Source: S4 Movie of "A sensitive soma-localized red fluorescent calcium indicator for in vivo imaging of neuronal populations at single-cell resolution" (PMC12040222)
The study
The authors re-engineer a red genetically encoded calcium sensor, FRCaMP, by inverting its topology (FRCaMPi), and fuse sensors to the ribosomal protein RPL10, a tag intended to keep them in the cell body ("Soma" versions). They test them in cultured cells, zebrafish larvae and mice.

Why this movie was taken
It compares four sensors in living brain. Awake, head-fixed C57BL/6J mice received AAV carrying one sensor in primary visual cortex; layer 2/3 neurons were imaged by single-plane two-photon microscopy (1,045 nm). Panels: jRGECO1a (existing sensor, top left), SomajRGECO1a (top right), FRCaMPi (bottom left), SomaFRCaMPi (bottom right). Red is sensor fluorescence, which brightens when calcium rises. Each field is 512 × 512 pixels, 0.994 μm/pixel, acquired at 7 Hz; the label says 2x speed. Scale bars 100 μm. No clock is printed. The caption does not say whether activity is spontaneous or evoked by visual gratings.

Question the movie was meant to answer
For each sensor, where in the tissue is the fluorescence, and does it change over time?

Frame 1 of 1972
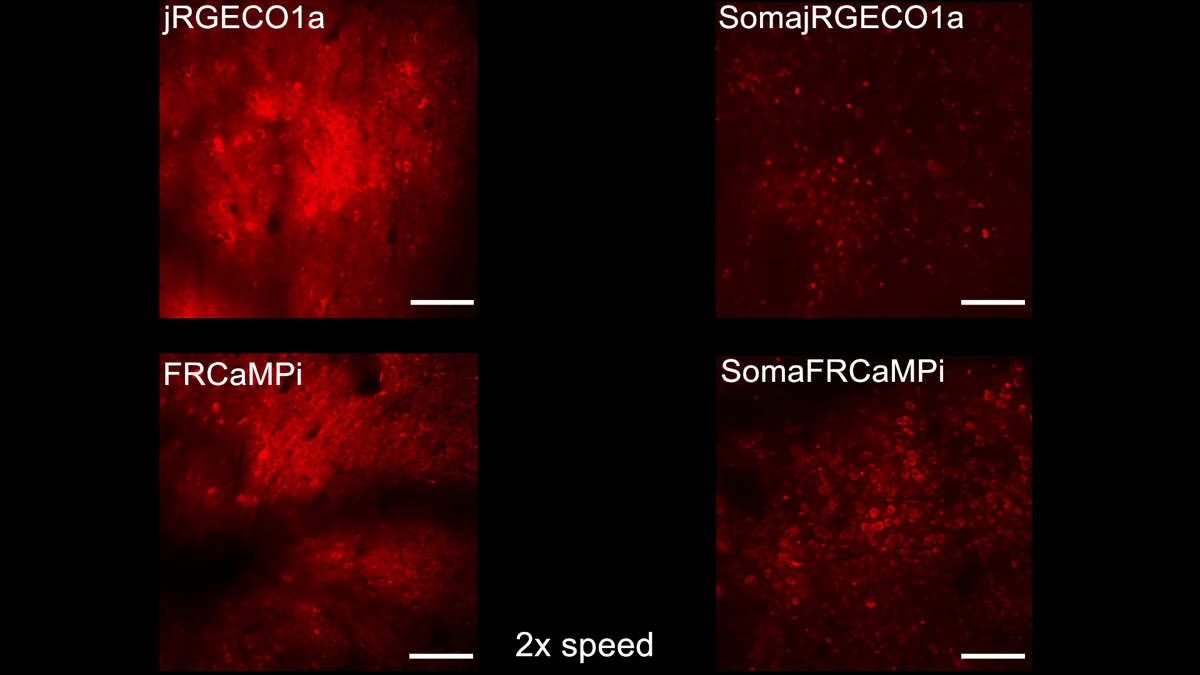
The layer 2/3 neurons of awake mouse visual cortex are making four calcium sensors from AAV, one sensor per field. When such a neuron fires, voltage-gated channels admit calcium, the sensor binds it and brightens, and the signal fades as pumps and exchangers clear the calcium. An untethered sensor diffuses into dendrites and axons, so their dense mesh, the neuropil, adds its own signal around each cell body. Fusion to RPL10 should hold the sensor on ribosomes, which are concentrated in somatic cytoplasm. The experiment asks whether this isolates cell bodies while still letting them report activity.

Already, jRGECO1a neurons show as rings within a bright neuropil haze, and FRCaMPi labels a felt of fine, roughly aligned processes with few distinct somata. SomaFRCaMPi instead marks many separate cell bodies, ringed around dark nuclei, against darker neuropil. SomajRGECO1a neuropil is also dark, but its signal sits in small, compact spots with few clear rings; these may be partial somata or sensor aggregates. Blood vessels exclude sensor and leave dark holes, while the broad dark band through the FRCaMPi field is probably the shadow of an overlying vessel. One frame cannot separate high calcium from high expression, so which neurons are active remains unknown.

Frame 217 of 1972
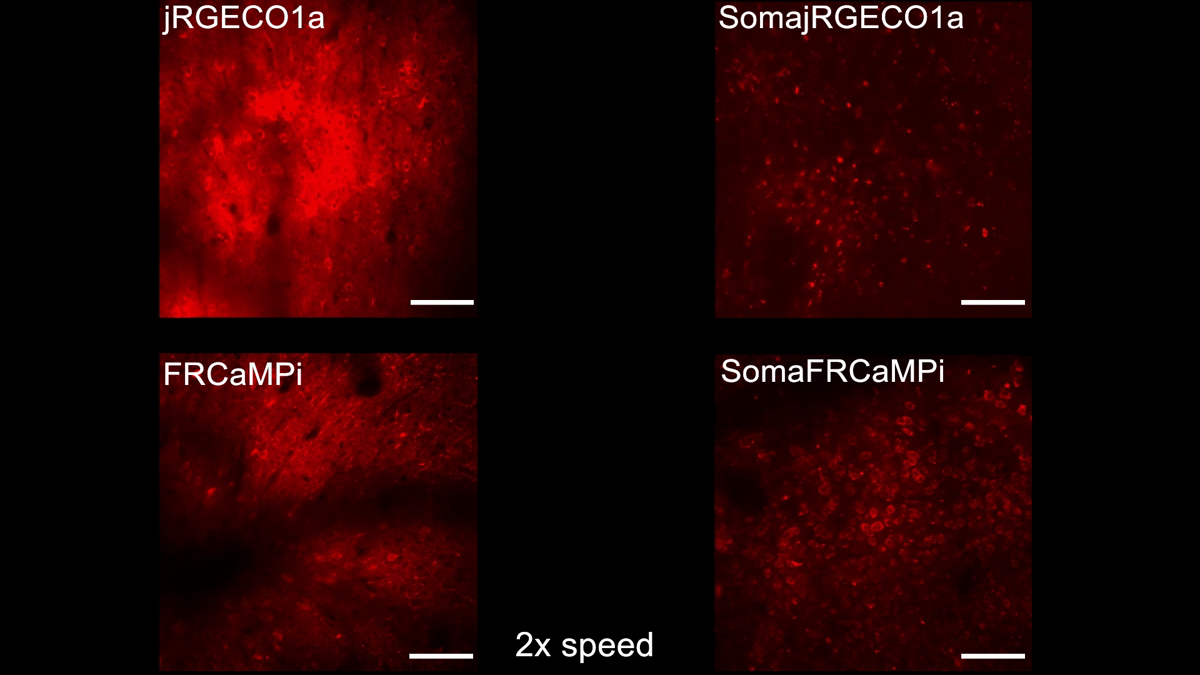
In the jRGECO1a field, many axons and dendrites have taken up calcium together, probably because shared input such as arousal, running or a visual stimulus drove the local network. The neuropil showed only smaller rises while individual somata brightened, then rose broadly by the latest frame, drowning many rings. Vessel gaps hold their positions, so a large tissue shift is an unlikely cause.

SomaFRCaMPi neurons report activity more individually: one soma low in the field is bright at the start, fades, brightens again midway and is dim now, and other scattered somata flare for about a second or two at different times. Late in the interval a dozen or so flare within about two seconds, with only a small rise in the haze between them. The RPL10-tethered sensor can therefore follow calcium, including brief coincident firing.

FRCaMPi neuropil on both sides of the vessel shadow is high around mid-interval and then falls; later a patch of somata and processes below the shadow brightens much more than the other side. The aligned processes are now fainter and more somata stand out, which could reflect falling neuropil calcium or a small focus shift. SomajRGECO1a spots mostly persist with modest brightness changes, so clear activity is harder to assign there.

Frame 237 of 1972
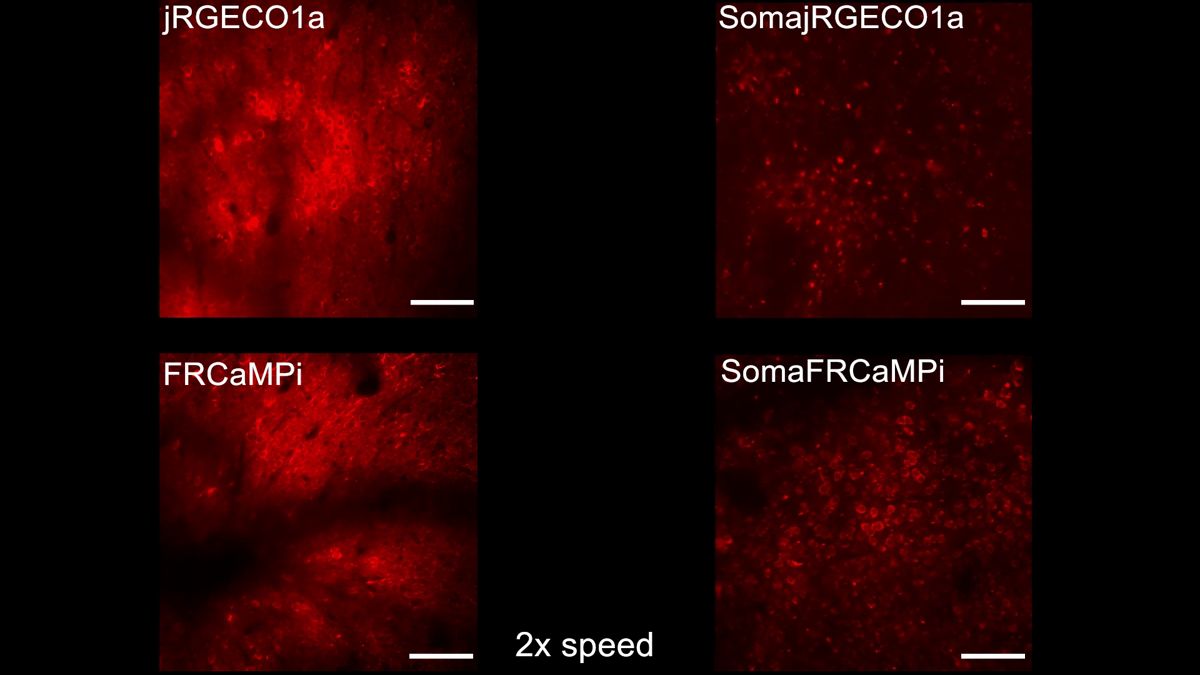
The calcium that rose together across the jRGECO1a neuropil is now being cleared: the haze falls gradually over these 20 frames (about 3 s if each is one acquisition), and somatic rings hidden at the peak reappear. This gradual return supports a shared activity transient, with pumps and exchangers lowering calcium and the sensor releasing it. Somata do not all follow the same course: one in the lower field fades early, while a small group to the left stays bright, probably because those cells are still active or express more sensor.

FRCaMPi neurons do the opposite late in the interval, as their aligned processes and a patch below the vessel shadow brighten. The haze on both sides of the shadow climbs by about a quarter in the last 8 frames, just over a second. Calcium entry would explain this, though a small focus shift may contribute where processes sharpen.

In SomaFRCaMPi most somata change little, but at the end a few scattered ones brighten strongly against dark neuropil, so these cells are firing without a comparable network-wide surge. SomajRGECO1a spots are nearly static.

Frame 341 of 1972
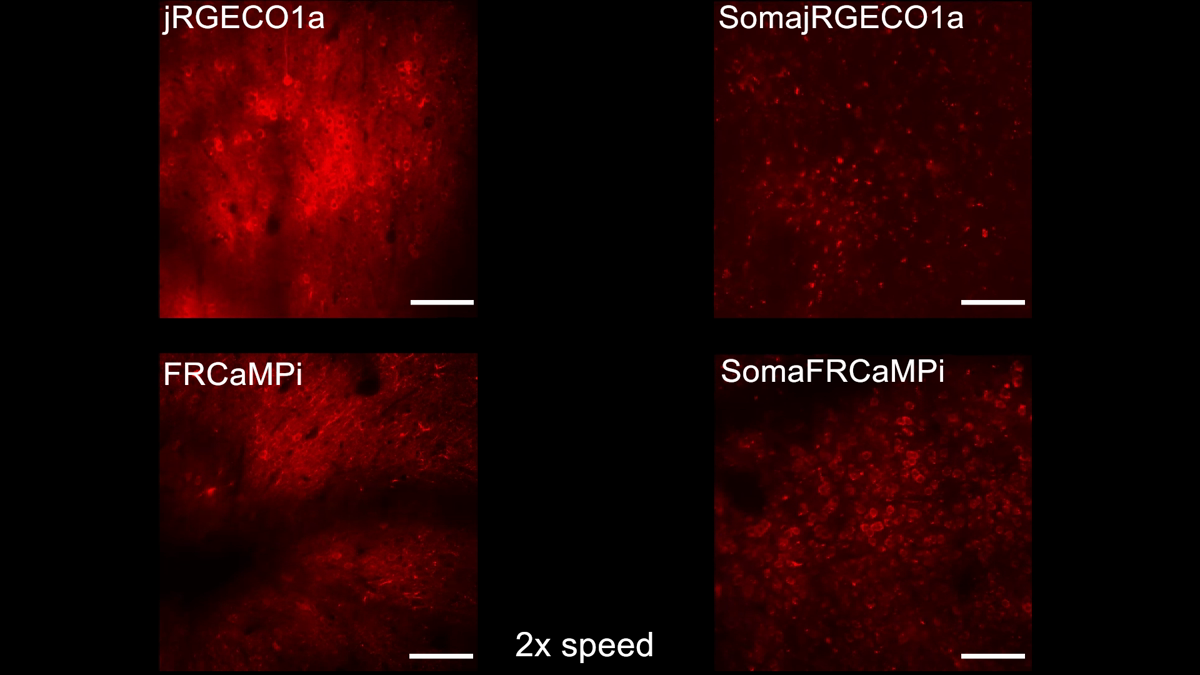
The FRCaMPi neurons come down from their raised calcium, are recruited once more, and come down again. The patch below the vessel shadow dims early and a few somata brighten again as rings midway. Then, about three quarters of the way through, neuropil on both sides of the shadow climbs within a second or two (if each frame is one acquisition), with left-edge somata and cells below, and this has decayed by the end. A second bout of shared drive followed by calcium clearance fits this. By the end, short, sharp processes stand out below the shadow and near the upper right edge. Active dendrites could do this, but sharpening at separate sites as somata disappear makes a focus shift at least as likely.

In the jRGECO1a field, a lower-left group flares past mid-interval and fades within seconds, supporting activity rather than high expression alone. A soma near the top, with a thin process, probably a dendrite, now stands out, while the central neuropil still blurs nearby rings.

One SomaFRCaMPi soma at the upper right flares and fades early, and one to the right follows, again single-cell events. In the last frames about a dozen somata brighten together with a slight rise in the haze around them, probably a brief shared event. SomajRGECO1a spots hardly change.

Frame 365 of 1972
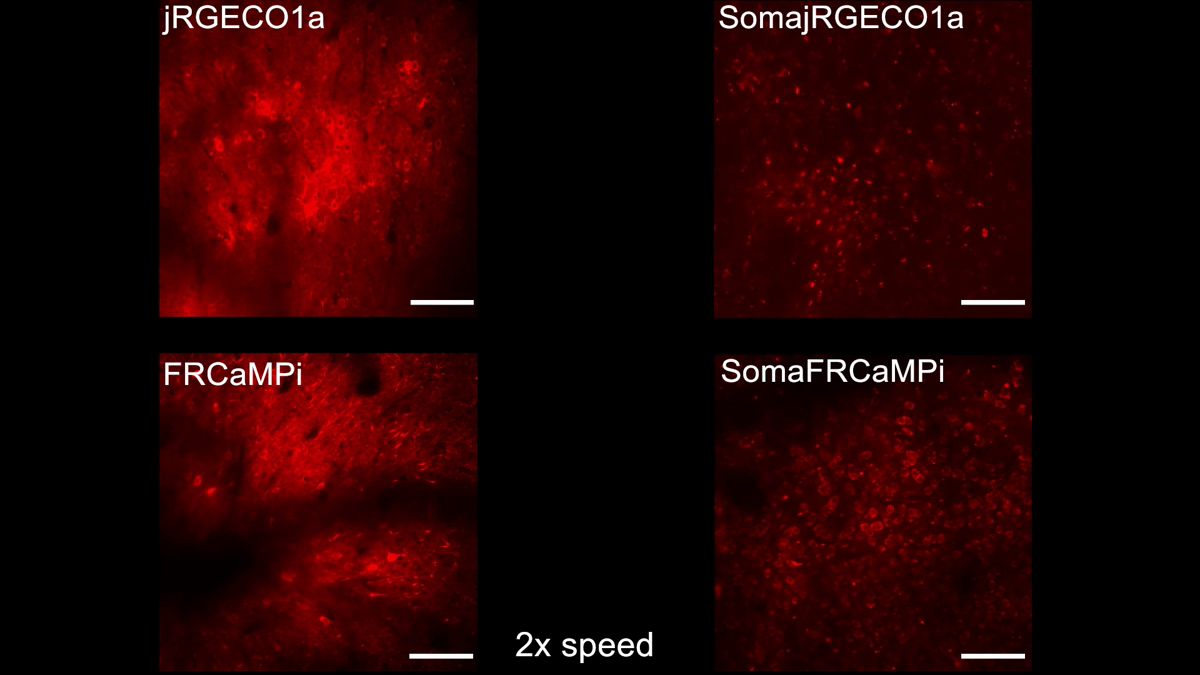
The FRCaMPi neurons are entering another bout of activity. Below the vessel shadow, two ringed somata stand out first. The surrounding neuropil then rises, and a neighbouring soma climbs within about a second (if each frame is one acquisition) to become the brightest cell there, its short tapering process probably a dendrite. The neuropil above the shadow brightens too, and somata at its left edge follow by the end. Somata and processes rising together fit calcium entry during shared network drive better than the focus shift considered earlier, though a small shift could still add to the sharpness.

The jRGECO1a neurons go the other way: their neuropil rises briefly in the first second, then dims as calcium is cleared, and central somatic rings re-emerge. While it dims, the lower-left group flares, so its firing does not simply follow the shared drive. The soma near the top fades with its process, so its brightness was probably a transient.

SomaFRCaMPi somata lose their modest brightening within about a second, together with the slight haze around them, as expected when a short shared calcium rise is cleared. SomajRGECO1a spots stay nearly constant.

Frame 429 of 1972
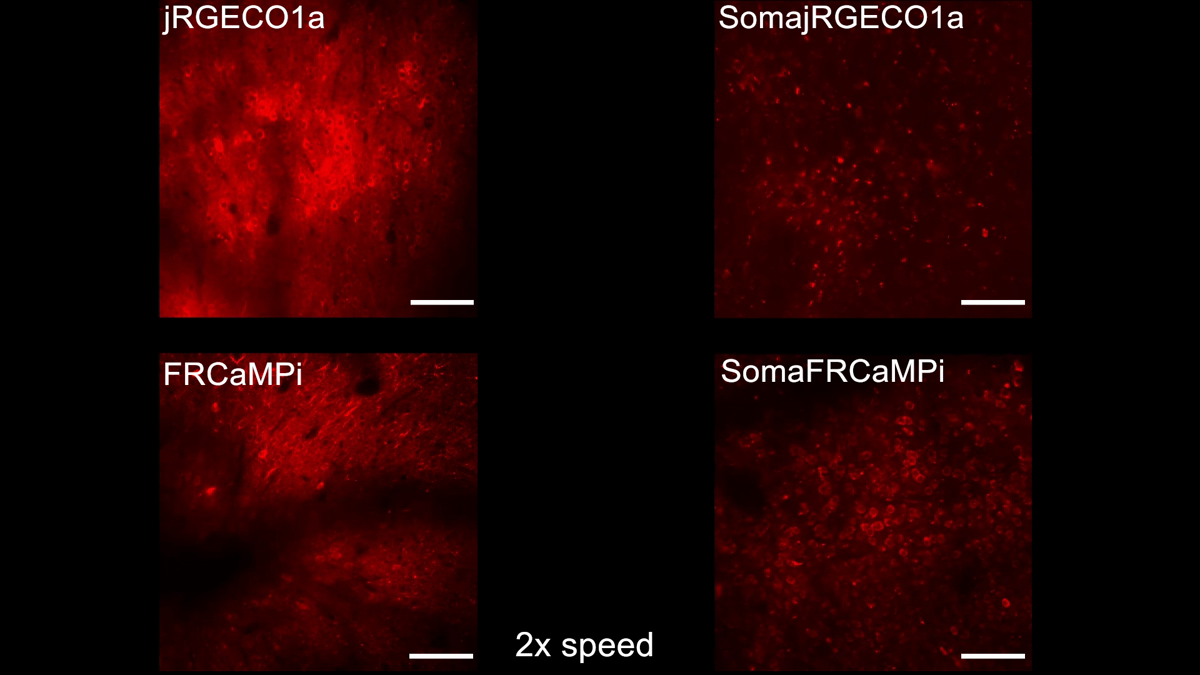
The FRCaMPi neurons pass through one more rise before their bout ends. Below the vessel shadow the brightest soma and haze dip early, neuropil on both sides then rises again together before mid-interval, and after that the somata and haze fall, as expected if firing slows and calcium is cleared. The pair of somata at the left edge stays bright longer, then one nearly disappears while the other persists, so these cells do not share one time course. Above the shadow, the aligned processes brighten midway and remain sharp as the lower somata vanish. They could be dendrites or axons still receiving drive, but a small focus shift again fits.

The jRGECO1a neuropil rises, eases back, then rises again in the centre, hiding rings, which suggests repeated shared calcium entry. One soma at the left edge flares briefly midway, while the lower-left group loses brightness.

SomaFRCaMPi neurons are unusually active here. Late in the interval several somata, most in the right half of the field, flare within about a second of one another, and one at the lower right then becomes distinctly bright by the end while its neighbours do not, probably single-cell firing. SomajRGECO1a spots remain nearly constant, leaving their responsiveness unresolved.

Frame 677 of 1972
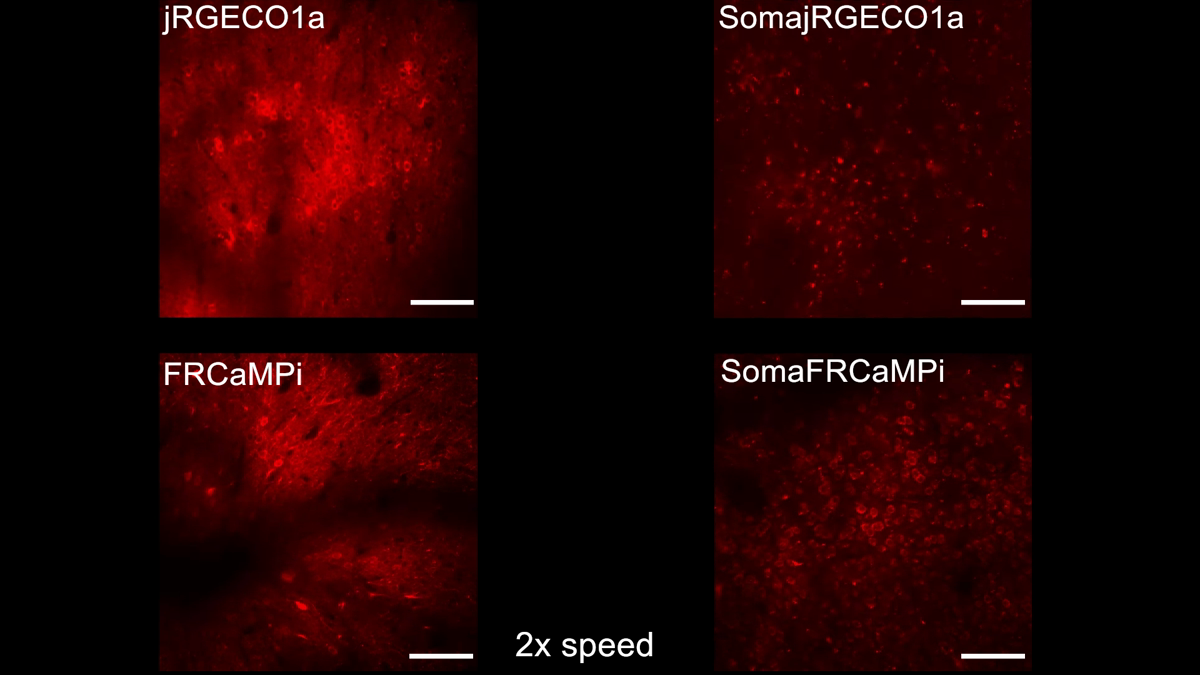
Layer 2/3 neurons in both untethered fields fire in separate, recurring bouts, with shared surges between them. In jRGECO1a, a ring near the upper left and one at the left edge brighten first. The neuropil across the whole field then rises by about a seventh and falls again within about 3 s (if each frame is one acquisition), the shape of a brief burst of common drive; the lower-left group follows, and later a soma low in the field flares alone. That group dims and is bright again now, which strengthens the case for repeated calcium entry rather than high expression. The neuropil ends modestly lower than it began.

Below the FRCaMPi vessel shadow, a cluster of somata and short processes lights up, fades, and partly returns, with a different soma bright in between as the neuropil rises on both sides. Now one soma there is strongly bright, with nearby processes that are probably dendrites. Because the leading cell changes while the aligned processes above persist, separate firing explains this better than a focus shift alone.

The lower-right SomaFRCaMPi soma fades early, confirming a transient, and other somata low in the field flare singly in turn. Late in the interval more than a dozen cells brighten for about a second, mostly toward the left side, together with the haze there; shared calcium entry is likely, though light from out-of-focus cells or a brief tissue movement could add to the haze. SomajRGECO1a spots again show no clear events.

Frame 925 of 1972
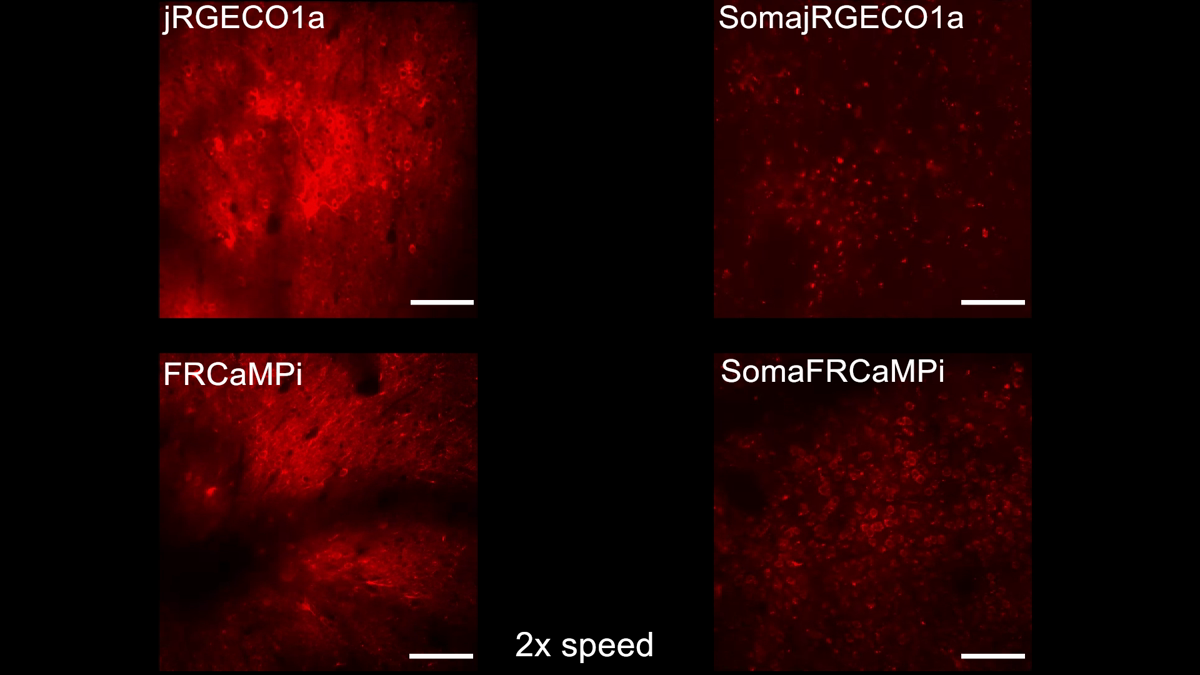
Different FRCaMPi neurons take turns being active, each for a short bout. The bright soma low in the field stays high at first, then goes dark as a soma bordering the vessel shadow and another at the left edge flare and subside. Several somata and processes below the shadow light up next, and as they dim, a few cells near the bottom edge flare in turn. Now those are quiet, while the neuropil patch below the shadow has risen, probably from renewed local input. Neighbours switching at different times fits separate firing better than a focus shift. One left-edge soma stays bright throughout, so high expression or sustained calcium could explain it.

The jRGECO1a neuropil has climbed again, mostly in the centre, so the earlier easing of shared drive was temporary; cell-specific changes are again harder to separate from this background. The lower-left group flares near mid-interval and is bright again now.

SomaFRCaMPi neurons also take turns: one low in the left half flares near mid-interval, and one low in the field flares twice, each for about a second or less, with the surrounding neuropil dark. The field as a whole dims modestly, from bleaching, lower calcium or a small plane change. SomajRGECO1a spots remain nearly constant.

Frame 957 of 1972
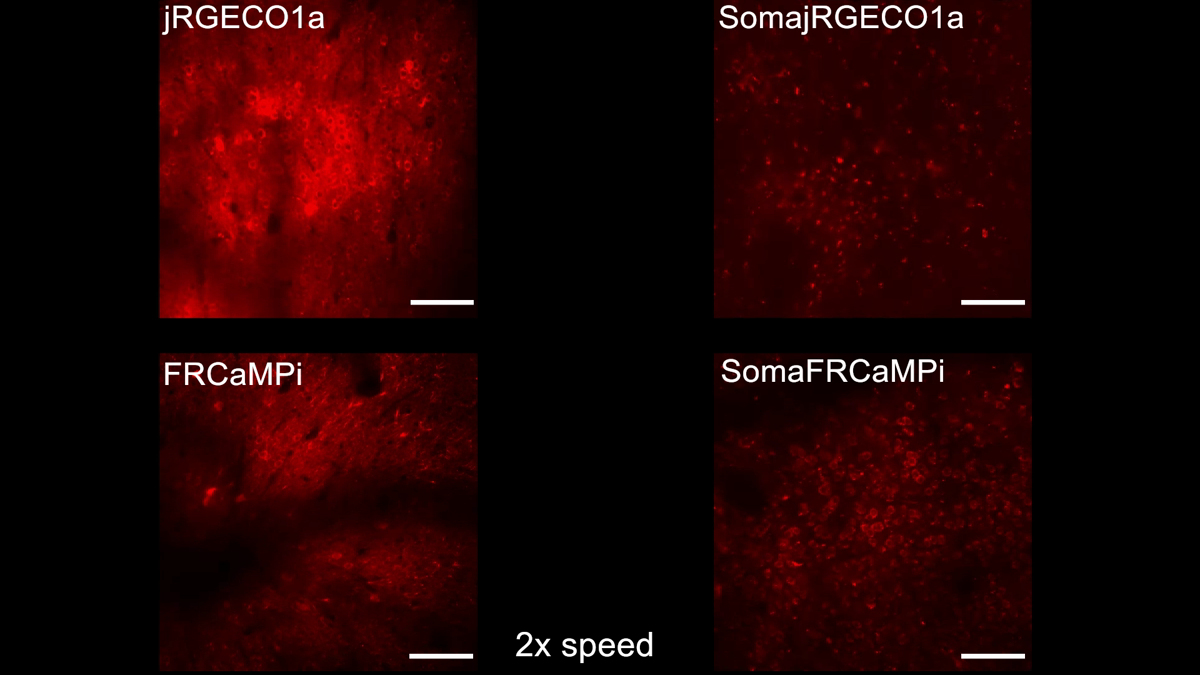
The FRCaMPi neurons pass through the strongest shared bout so far, and their calcium is then cleared. The neuropil climbs by mid-interval on both sides of the vessel shadow, by about a sixth above it and somewhat less below, then falls together by nearly a third within about 2 s (if each frame is one acquisition), as expected when common drive stops and pumps outpace entry. Individual cells keep their own timing: ringed somata below the shadow and one at its border brighten and fade, a soma near the upper left flares from quiet and subsides more slowly, and a left-edge soma brightens beside its persistent neighbour while the neuropil is already falling. That opposite course argues against a simple brightness or focus change.

The jRGECO1a neuropil wavers and ends modestly lower, uncovering central rings, and the lower-left group dims again, while an upper-right soma brightens.

One left-edge SomaFRCaMPi soma brightens early and fades within about 2 s, without any neuropil surge. SomajRGECO1a spots show no clear events.

